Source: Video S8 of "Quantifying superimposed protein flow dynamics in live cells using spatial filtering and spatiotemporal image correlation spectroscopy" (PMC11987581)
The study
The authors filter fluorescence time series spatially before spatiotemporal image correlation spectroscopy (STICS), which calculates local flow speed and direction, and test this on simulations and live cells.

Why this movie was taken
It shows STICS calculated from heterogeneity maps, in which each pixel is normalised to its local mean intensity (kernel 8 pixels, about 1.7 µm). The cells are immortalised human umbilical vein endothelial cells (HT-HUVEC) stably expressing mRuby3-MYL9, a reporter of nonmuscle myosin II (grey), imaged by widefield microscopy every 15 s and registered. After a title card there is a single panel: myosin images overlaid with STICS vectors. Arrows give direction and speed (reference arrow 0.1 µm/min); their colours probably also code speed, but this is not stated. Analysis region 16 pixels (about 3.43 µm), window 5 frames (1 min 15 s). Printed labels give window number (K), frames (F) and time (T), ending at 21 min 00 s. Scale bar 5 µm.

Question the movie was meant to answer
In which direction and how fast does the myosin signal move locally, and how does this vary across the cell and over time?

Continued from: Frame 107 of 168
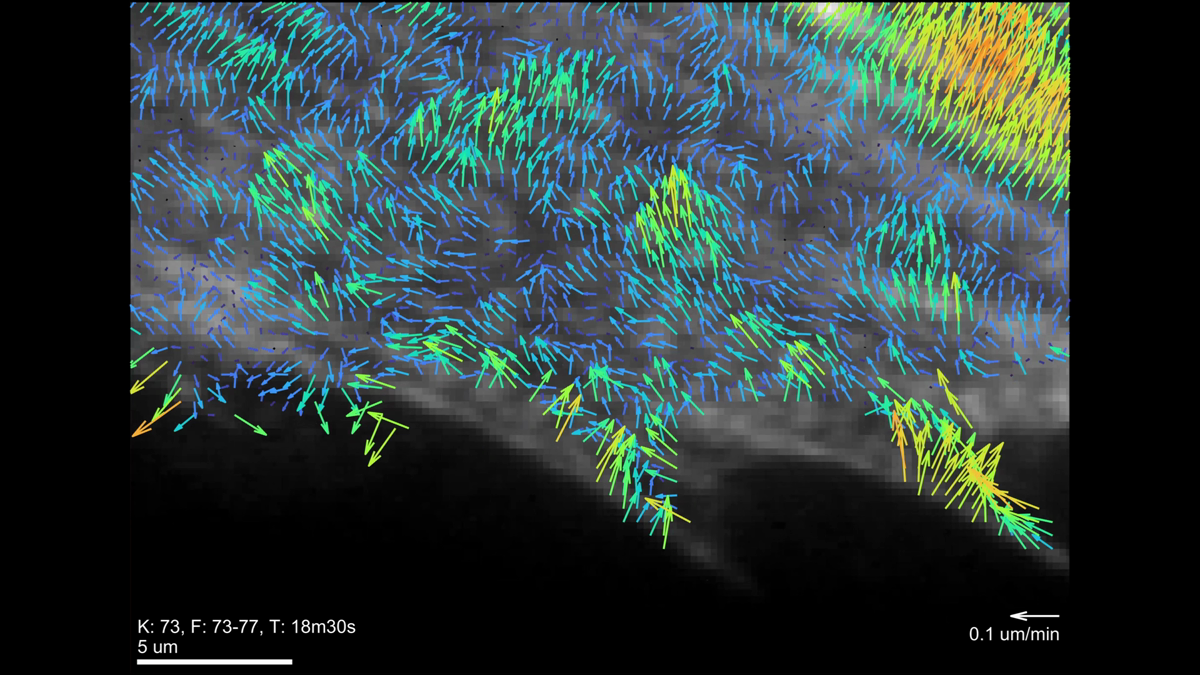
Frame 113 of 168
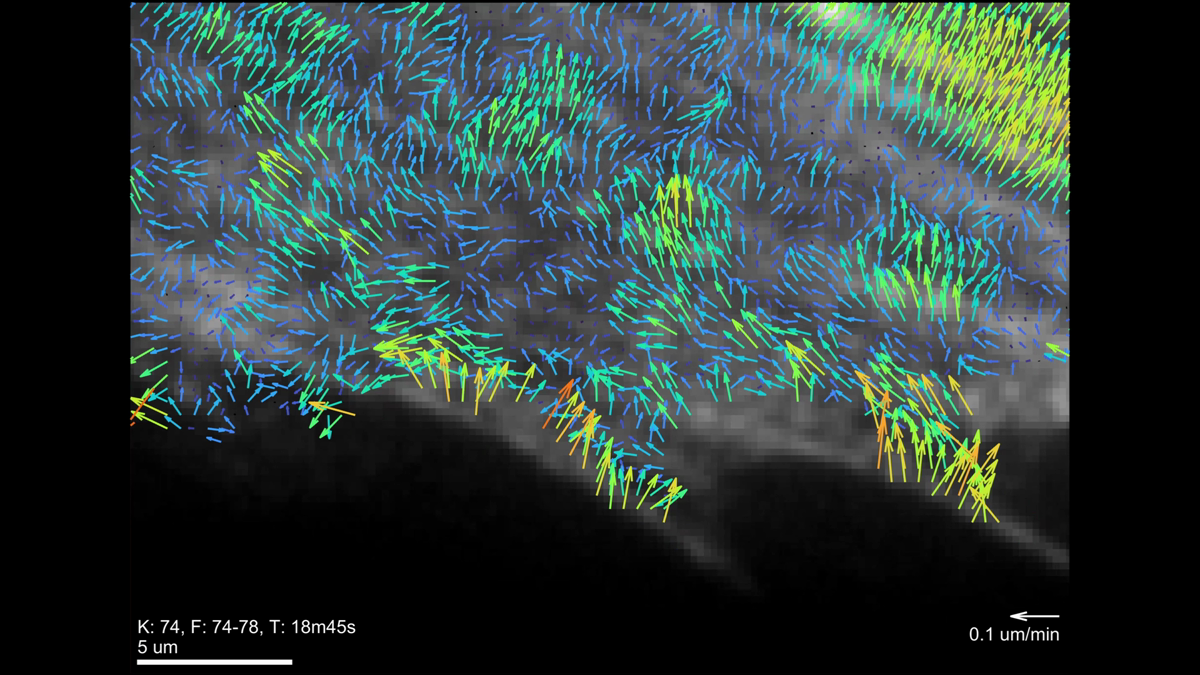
The myosin network now moves inward faster along much of its margin by 18 min 45 s, while the deep domain crossing the oblique bundles slows again, to about 0.1 µm/min. Because edge and depth change oppositely, a uniform registration shift cannot explain both. Edge speeds near 0.1 µm/min drop to a few hundredths a few µm behind, both at the end of the concave arc and between the projection and the far margin.

The outline separates these two edges. The concave arc has receded by about 0.2 µm since the first window, and the projection's inner flank by about 1.3 µm, so inward pull there is real. The margin between the projection and the far margin has moved by less than 0.1 µm, so its fast vectors may be a brief change or an effect of the dark background; four of the five images are shared with the last window. Myosin-based shortening is therefore best supported along the arc.

Near the far margin, sideways drift strengthens while the deep domain keeps its heading, so part of that turn is probably local movement. Most strong outward vectors there have gone, yet the faint protrusion persists and is still widening, so protrusion continues where myosin is too sparse to track well.

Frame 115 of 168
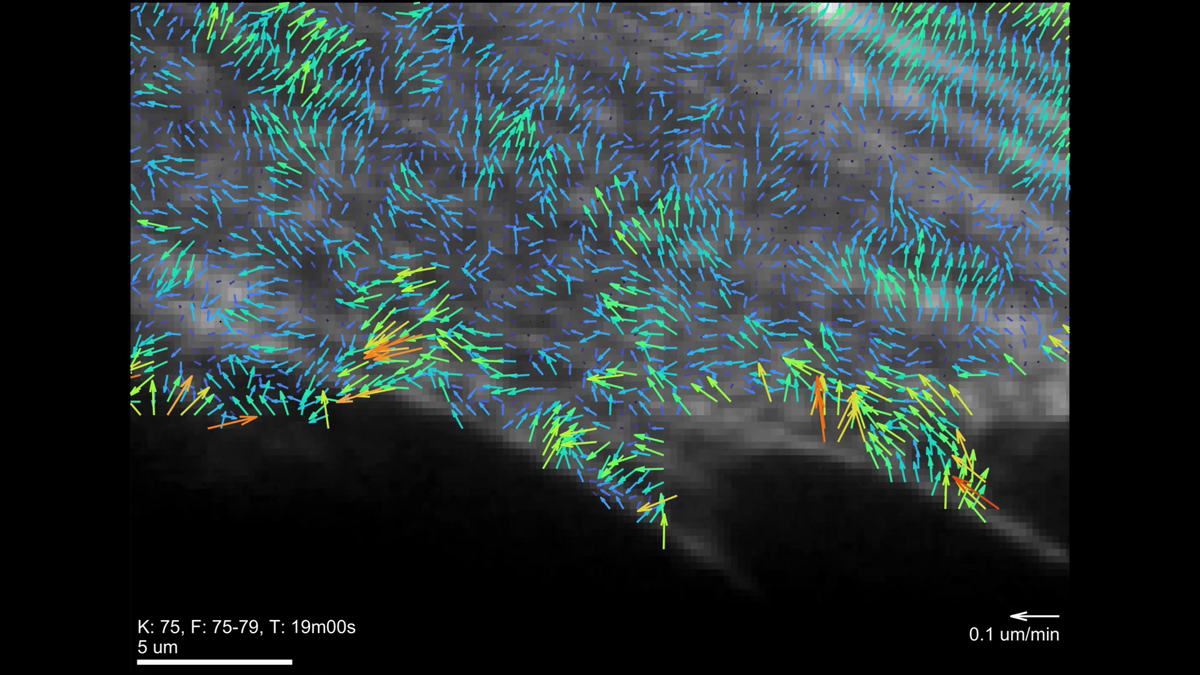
The myosin network loses much of its inward motion by 19 min 00 s. In the domain crossing the oblique bundles, drift falls to roughly half its last speed, mostly near 0.05-0.06 µm/min, still inward. The pull has weakened, or anchorage has tightened, without recoil. Inward speed drops in many regions, so residual registration error may contribute; the displayed myosin pattern also jumps by about 0.1 µm inward and sideways as a whole in this interval. The unequal losses and a small deep patch that keeps its speed point to local changes too.

Between the projection and the far margin, fast inward vectors have nearly vanished and the outline has stayed put, so that edge was probably not shortening. Just behind it, the sideways-moving patch strengthens to about 0.12 µm/min and tilts slightly outward. Its growth from an existing drift favours some real movement, perhaps a bundle sliding along the edge, though its size near one analysis region also allows a single myosin cluster. At the end of the concave arc, inward motion persists but turns partly sideways, while the bay there keeps widening. The faint protrusion at the far margin now reaches roughly 2 µm beyond the first outline in places.

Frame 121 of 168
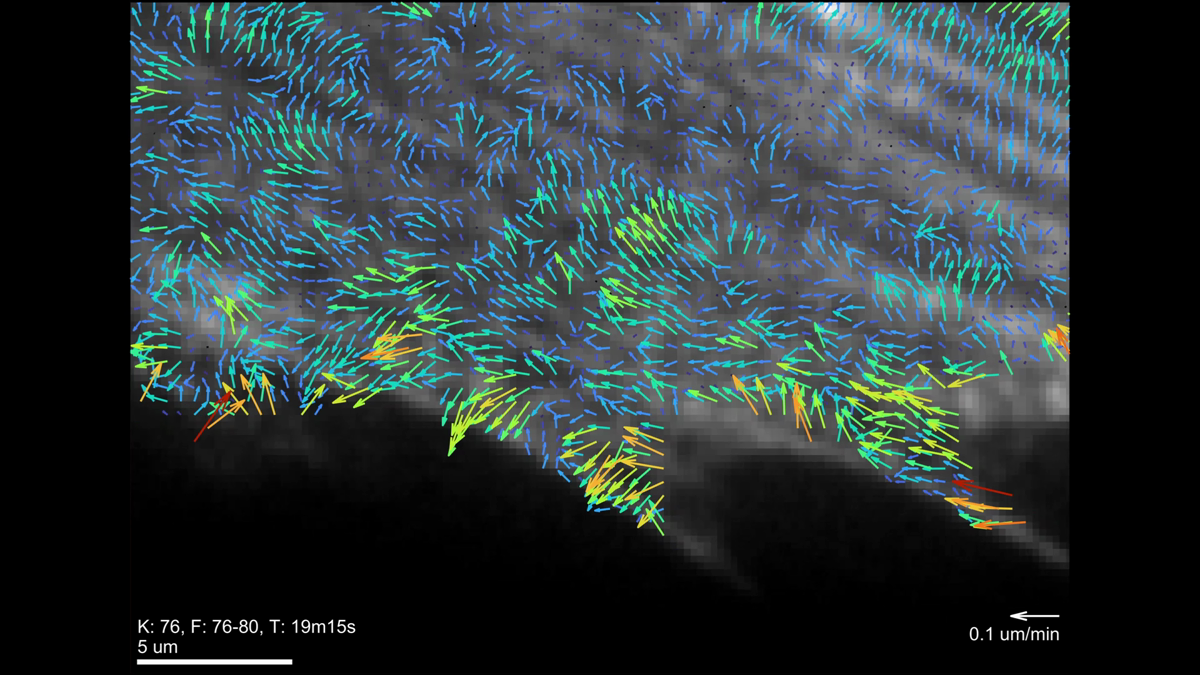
The myosin network shifts further from inward to sideways drift by 19 min 15 s, along the edge and away from the deep bundles. The turn now includes the end of the concave arc, the projection and much of the cortex between. The domain crossing the oblique bundles slows again, with many vectors nearly still and faster inward motion left mainly at its far end. This window shares no images with the 18 min 00 s peak, so the decline is not built in by overlap. The pull there has probably weakened or its anchorage tightened.

Most of the shared sideways motion is probably residual registration error, because the myosin pattern shifts sideways together across the whole field, interior and arc alike. The nearly still bundles do not argue against this: a sideways and inward shift runs close to their own axis, where correlation detects movement poorly. The patch midway to the edge speeds up to about 0.08-0.09 µm/min, while the sideways patch behind the far margin shrinks, weakening the idea of a single bundle sliding there.

Between that margin and the projection, inward vectors flip to sideways and outward after one new image, without edge advance, so this is probably noise near background. The faint protrusion at the far margin itself persists.

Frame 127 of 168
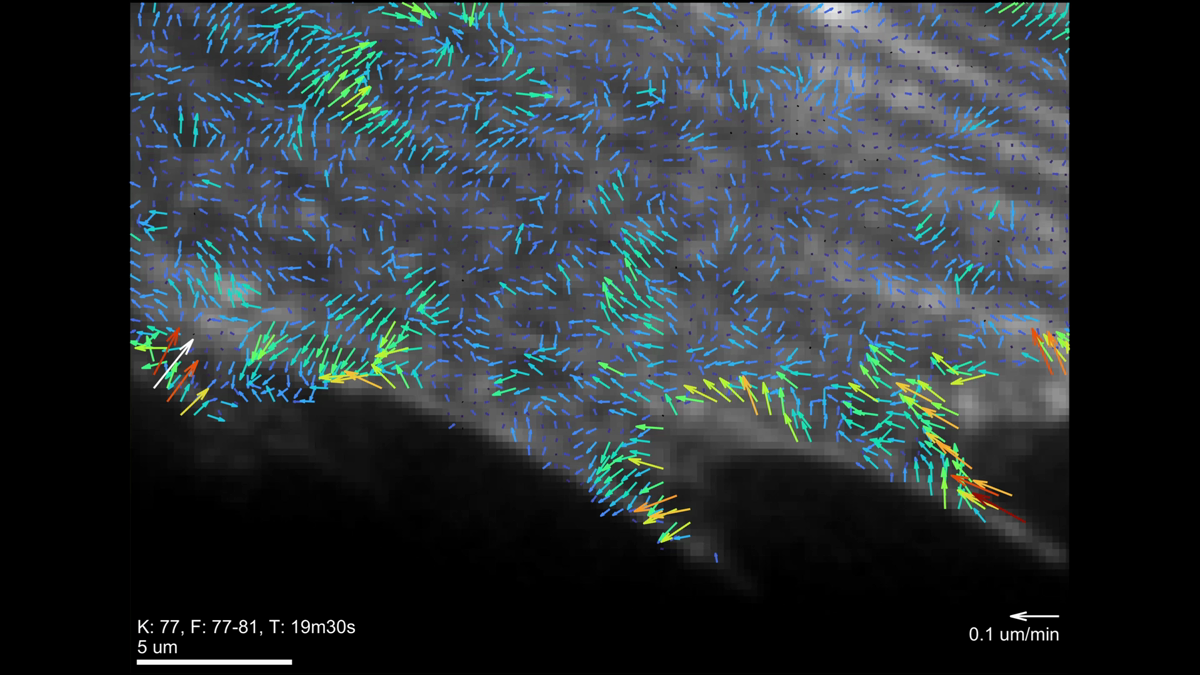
The myosin network comes close to a standstill by 19 min 30 s. In the domain crossing the oblique bundles, most vectors are now only a few hundredths of a µm/min or less, with no clear reversal. The myosin pattern itself scarcely shifts anywhere in this interval, interior or arc, so the stop is shared by the whole field. A weaker pull or firmer anchorage would still fit, but a loss this broad and abrupt, after exchanging one of five images, suggests that registration error was adding to the earlier drift or is now cancelling it.

The sideways drift also collapses over much of the cortex, and the patch midway to the edge slows to about 0.05-0.06 µm/min. A deep patch on the side away from the oblique bundles strengthens instead, moving inward and toward them at about 0.07-0.08 µm/min, so some change is local.

Along the concave arc, inward motion persists while the cortex behind slows, keeping local shortening plausible; the bay beside the projection has widened to about 1.8 µm since the first window. Near the projection the outward vectors have gone, but a sideways-outward patch remains just behind the far margin, next to the faint protrusion, which has reached about 2 µm.

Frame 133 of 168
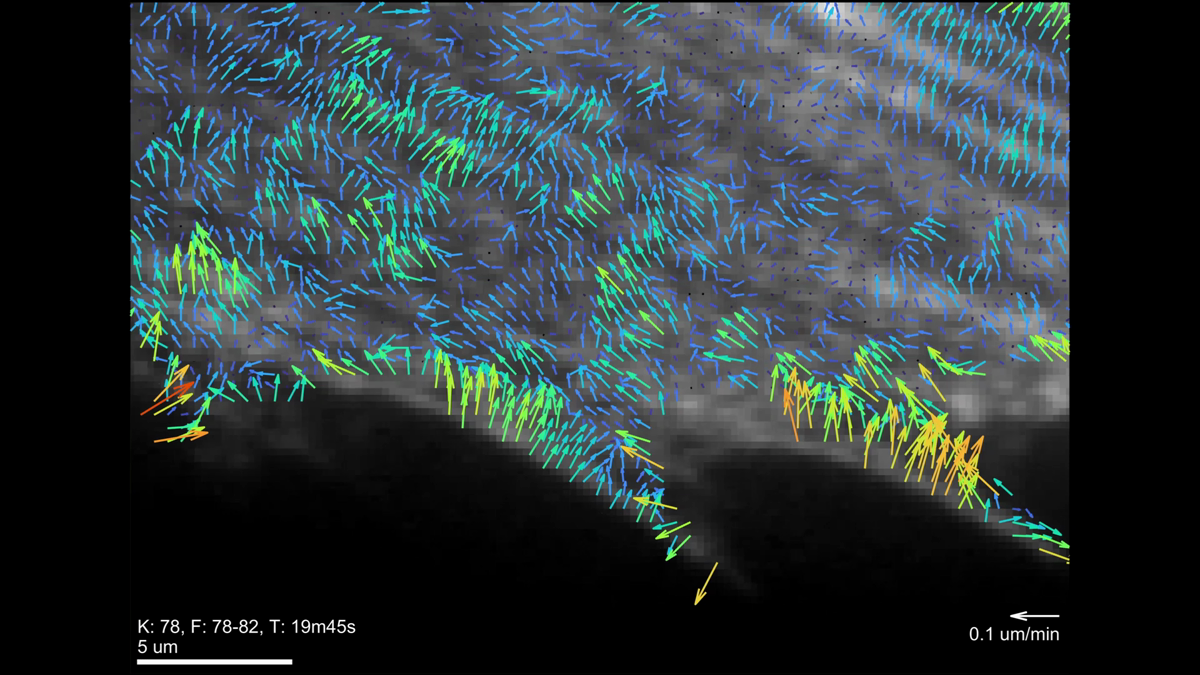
The myosin network resumes inward drift by 19 min 45 s, so the near standstill was a brief pause or partly residual registration error. In the domain crossing the oblique bundles, inward motion returns at about 0.05 µm/min on its former heading, fitting a pull that fluctuates but is not lost. The other deep patch spreads into a band while its peak speed hardly changes. The return is again shared across the field, so much of it may be a common shift, although the unequal speeds show some local difference.

Between the projection and far margin, edge myosin now moves inward at up to about 0.1 µm/min, and the concave arc turns more directly inward. Only the arc has an outline that has receded, by about 0.3 µm since the first window, so local shortening is better supported there than along the other edge, which has stayed in place. The sideways-outward patch behind the far margin disappears, while the faint protrusion outside it holds at about 2 µm without advancing further.

Near that margin, a myosin-rich spot dims beside fast inward vectors, so local myosin loss may mimic some movement.

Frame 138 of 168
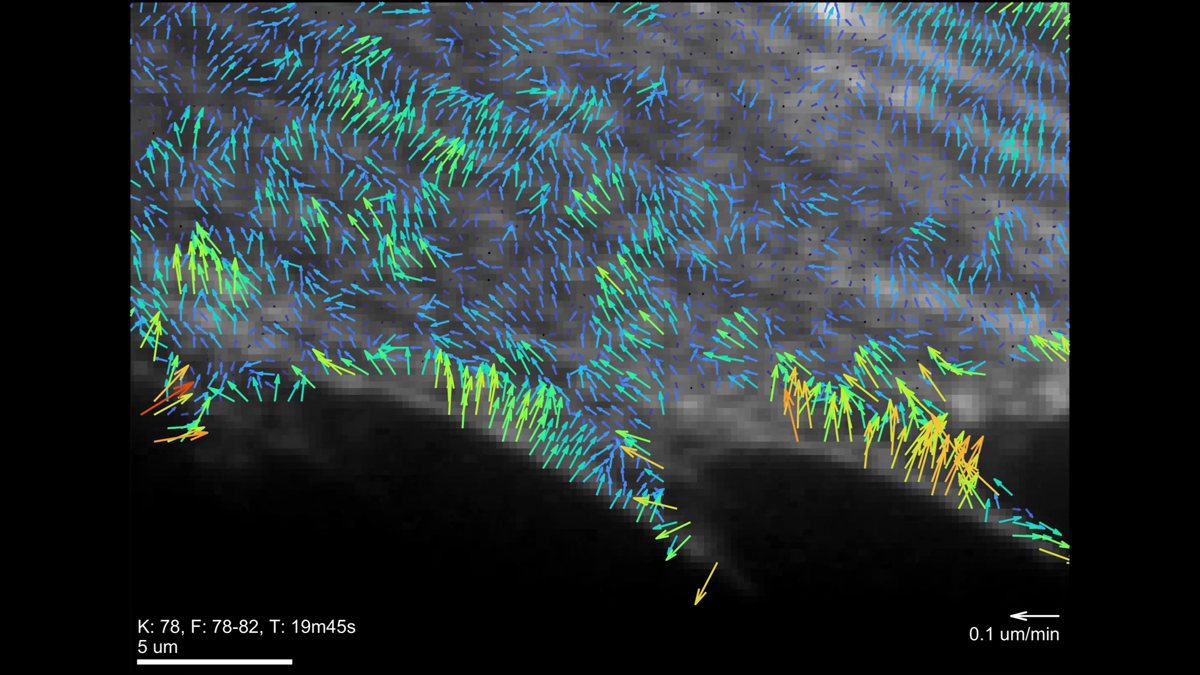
The myosin network shows no new behaviour: the clock stays at 19 min 45 s, with the same vectors and myosin pattern, so this held measurement cannot show whether the renewed inward drift lasts.

The held map does suggest where the margin may be anchored. Between the far margin and the projection, edge myosin slows from about 0.1 µm/min to roughly half that as it nears the projection, while the concave arc on the other side moves inward at 0.1 µm/min or more. The outline agrees: the projection's outer edge has stayed within about 0.1 µm since the first window, while its inner flank, facing the arc, has withdrawn nearly 2 µm. In other adherent cells, concave actomyosin arcs span between adhesion sites and pull inward (PMC8391736), so the outer edge of the projection is probably pinned while the bay deepens. Adhesions are unlabelled, however. Much of the myosin-rich cortex at the projection's base has no vectors at all, which means no reported flow rather than stillness.

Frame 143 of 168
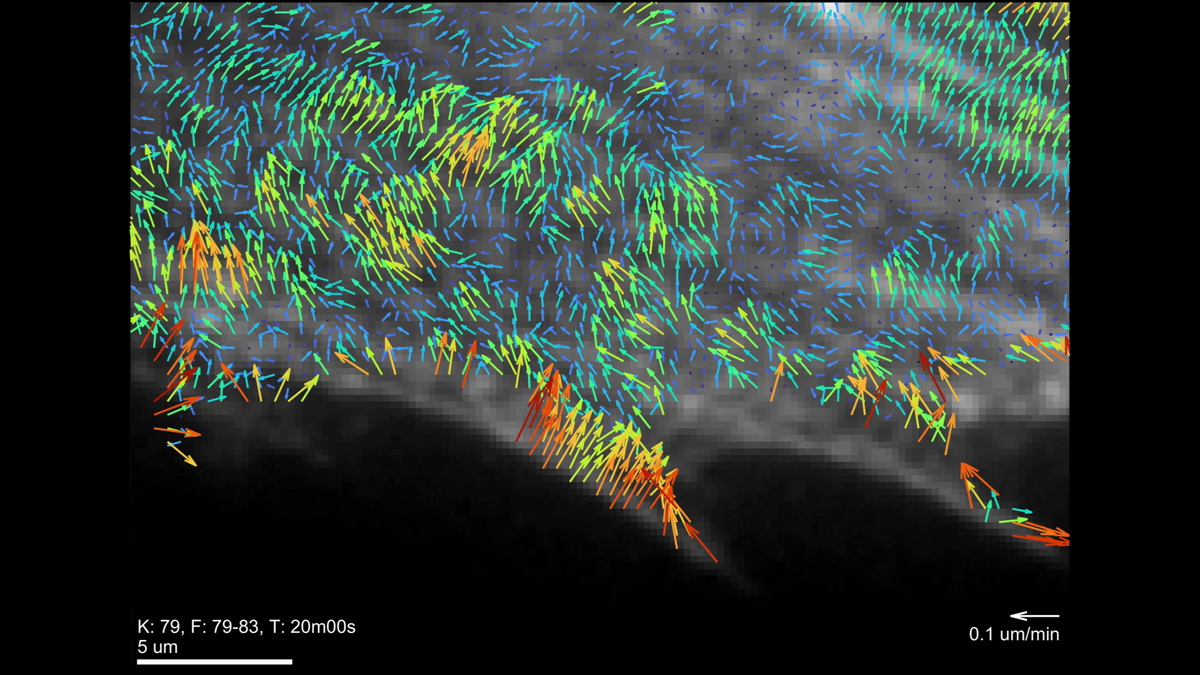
The myosin network accelerates inward by 20 min 00 s, recovering further from its near standstill. In the domain crossing the oblique bundles, drift rises to roughly 0.05-0.08 µm/min on the same heading. The other deep band reaches about 0.1 µm/min, and the patch behind the far margin about 0.14. The images in this window share an inward and sideways shift of about 0.15 µm across the whole field, so much of so broad a gain is probably residual registration error. The slow cortex beside the oblique bundles is weaker evidence against that than it looks, because such a shift runs nearly along the bundles. Renewed pull or loosened anchorage could add a local part.

Edge myosin next to the projection speeds up from about 0.05 to 0.1-0.15 µm/min, and vectors along the projection turn inward, which alone would argue against pinning. Yet the projection's outer edge does not move, so pinning still fits better, with the vectors inflated by the shared shift or by empty background. The concave arc loses most of its vectors, leaving scattered, mostly inward ones, but its outline remains drawn in, about 0.3 µm behind its first position. The faint protrusion at the far margin is still extended.

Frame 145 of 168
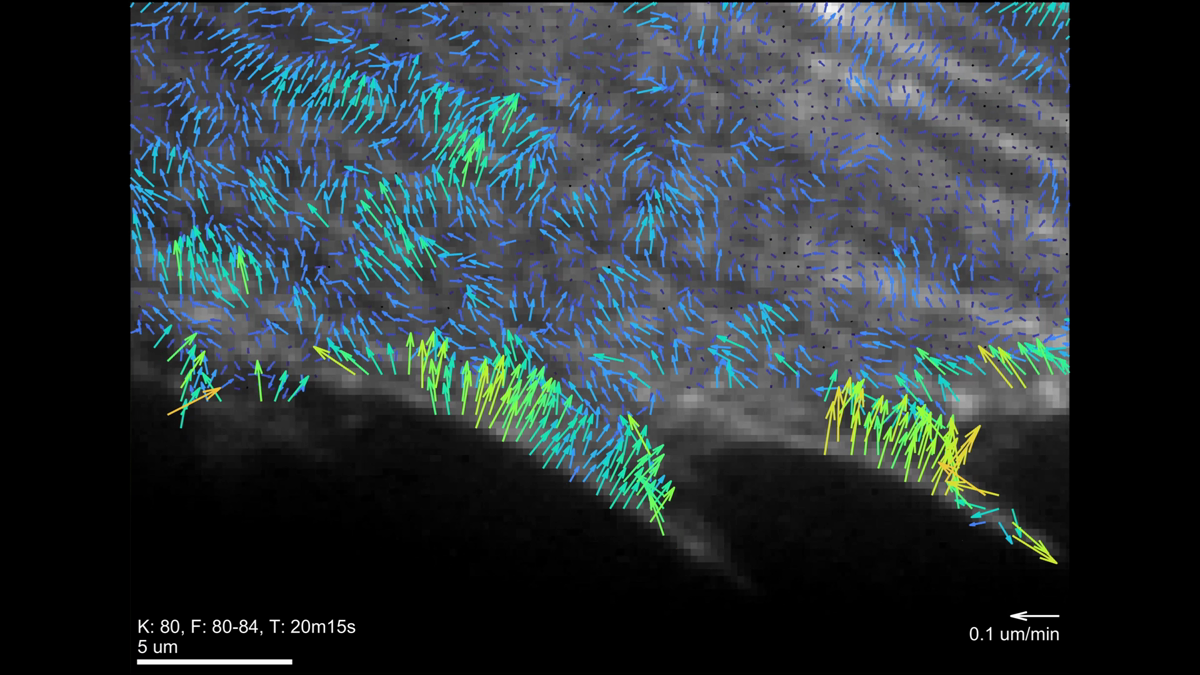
The myosin network slows sharply again by 20 min 15 s, with most headings kept. In the domain crossing the oblique bundles, drift falls to a few hundredths of a µm/min or less, while the other deep band drops to about 0.05-0.09 and the patch behind the far margin to about 0.08. The acceleration I described last time was therefore brief, or exaggerated by one image's influence on the fit. The shift shared by the whole field also drops between these windows, so residual registration error probably accounts for much of the fall. Pull or anchorage may be fluctuating as well, but a change this abrupt between overlapping windows cannot establish it.

The margin stays faster than the interior. The concave arc regains coherent inward vectors of about 0.1-0.13 µm/min beside slow cortex, and its outline has receded further, to nearly 0.4 µm behind its first position, so local shortening by myosin II is the best-supported local event. The bay beside the projection has widened to more than 2 µm. Edge myosin next to the projection slows to roughly 0.05-0.1 µm/min, and the projection's outer edge stays in place, so it narrows from its inner side rather than withdrawing as a whole.

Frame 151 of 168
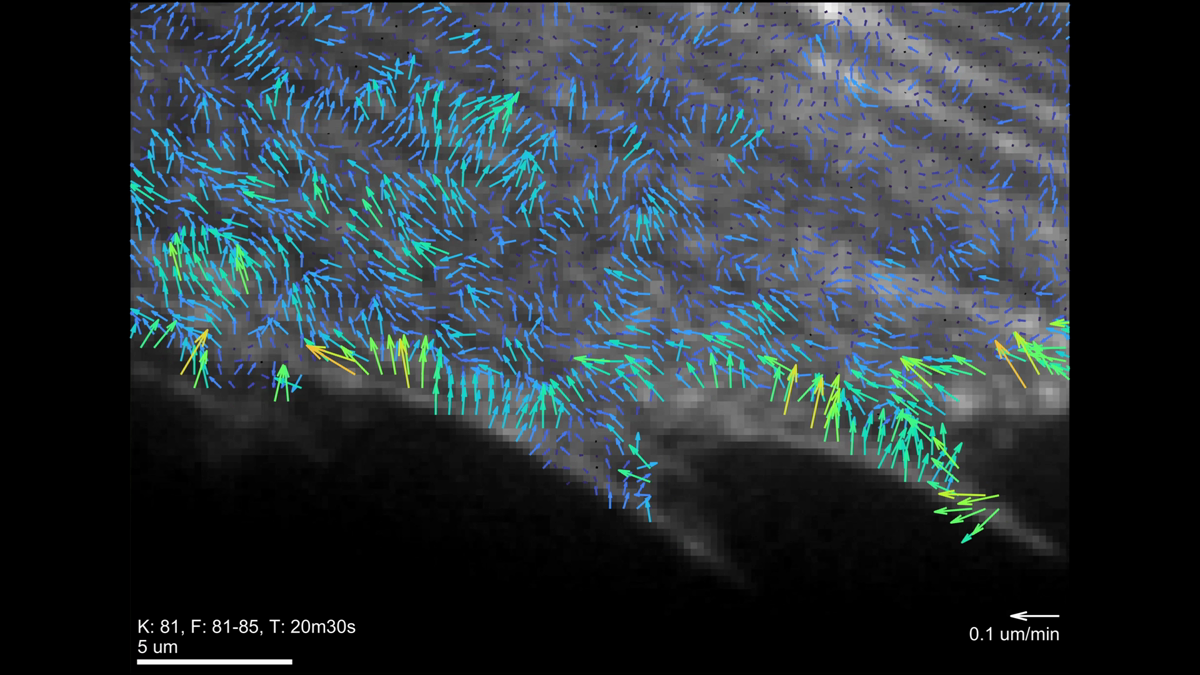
The myosin network loses inward speed along its margin by 20 min 30 s, while the cortex behind the concave arc picks up a slow drift sideways along the edge, away from the oblique bundles. Along the arc, the fastest stretch drops from about 0.1-0.13 µm/min to mostly 0.07-0.09, and its outline barely recedes in this interval. With the cortex behind it now at a few hundredths, the speed gradient is shallower, so local shortening by myosin II has probably eased there.

A similar sideways drift appeared at 19 min 15 s in a window sharing no images with this one, so the network may favour this direction. Repeated registration error is more likely, because both windows share a sideways shift across the whole field. The nearly still oblique bundles cannot exclude this, since the shift runs close to their axis, where correlation detects movement poorly.

Edge myosin between the far margin and projection now nearly stops beside the projection while moving at about 0.08 µm/min farther away, which fits pinning there, although the same stretch moved fast 30 s ago. At the far margin the faint protrusion begins to dim and draw back slightly, while a few brighter myosin strands lie within it; perhaps myosin II is entering the protrusion and pulling it in.

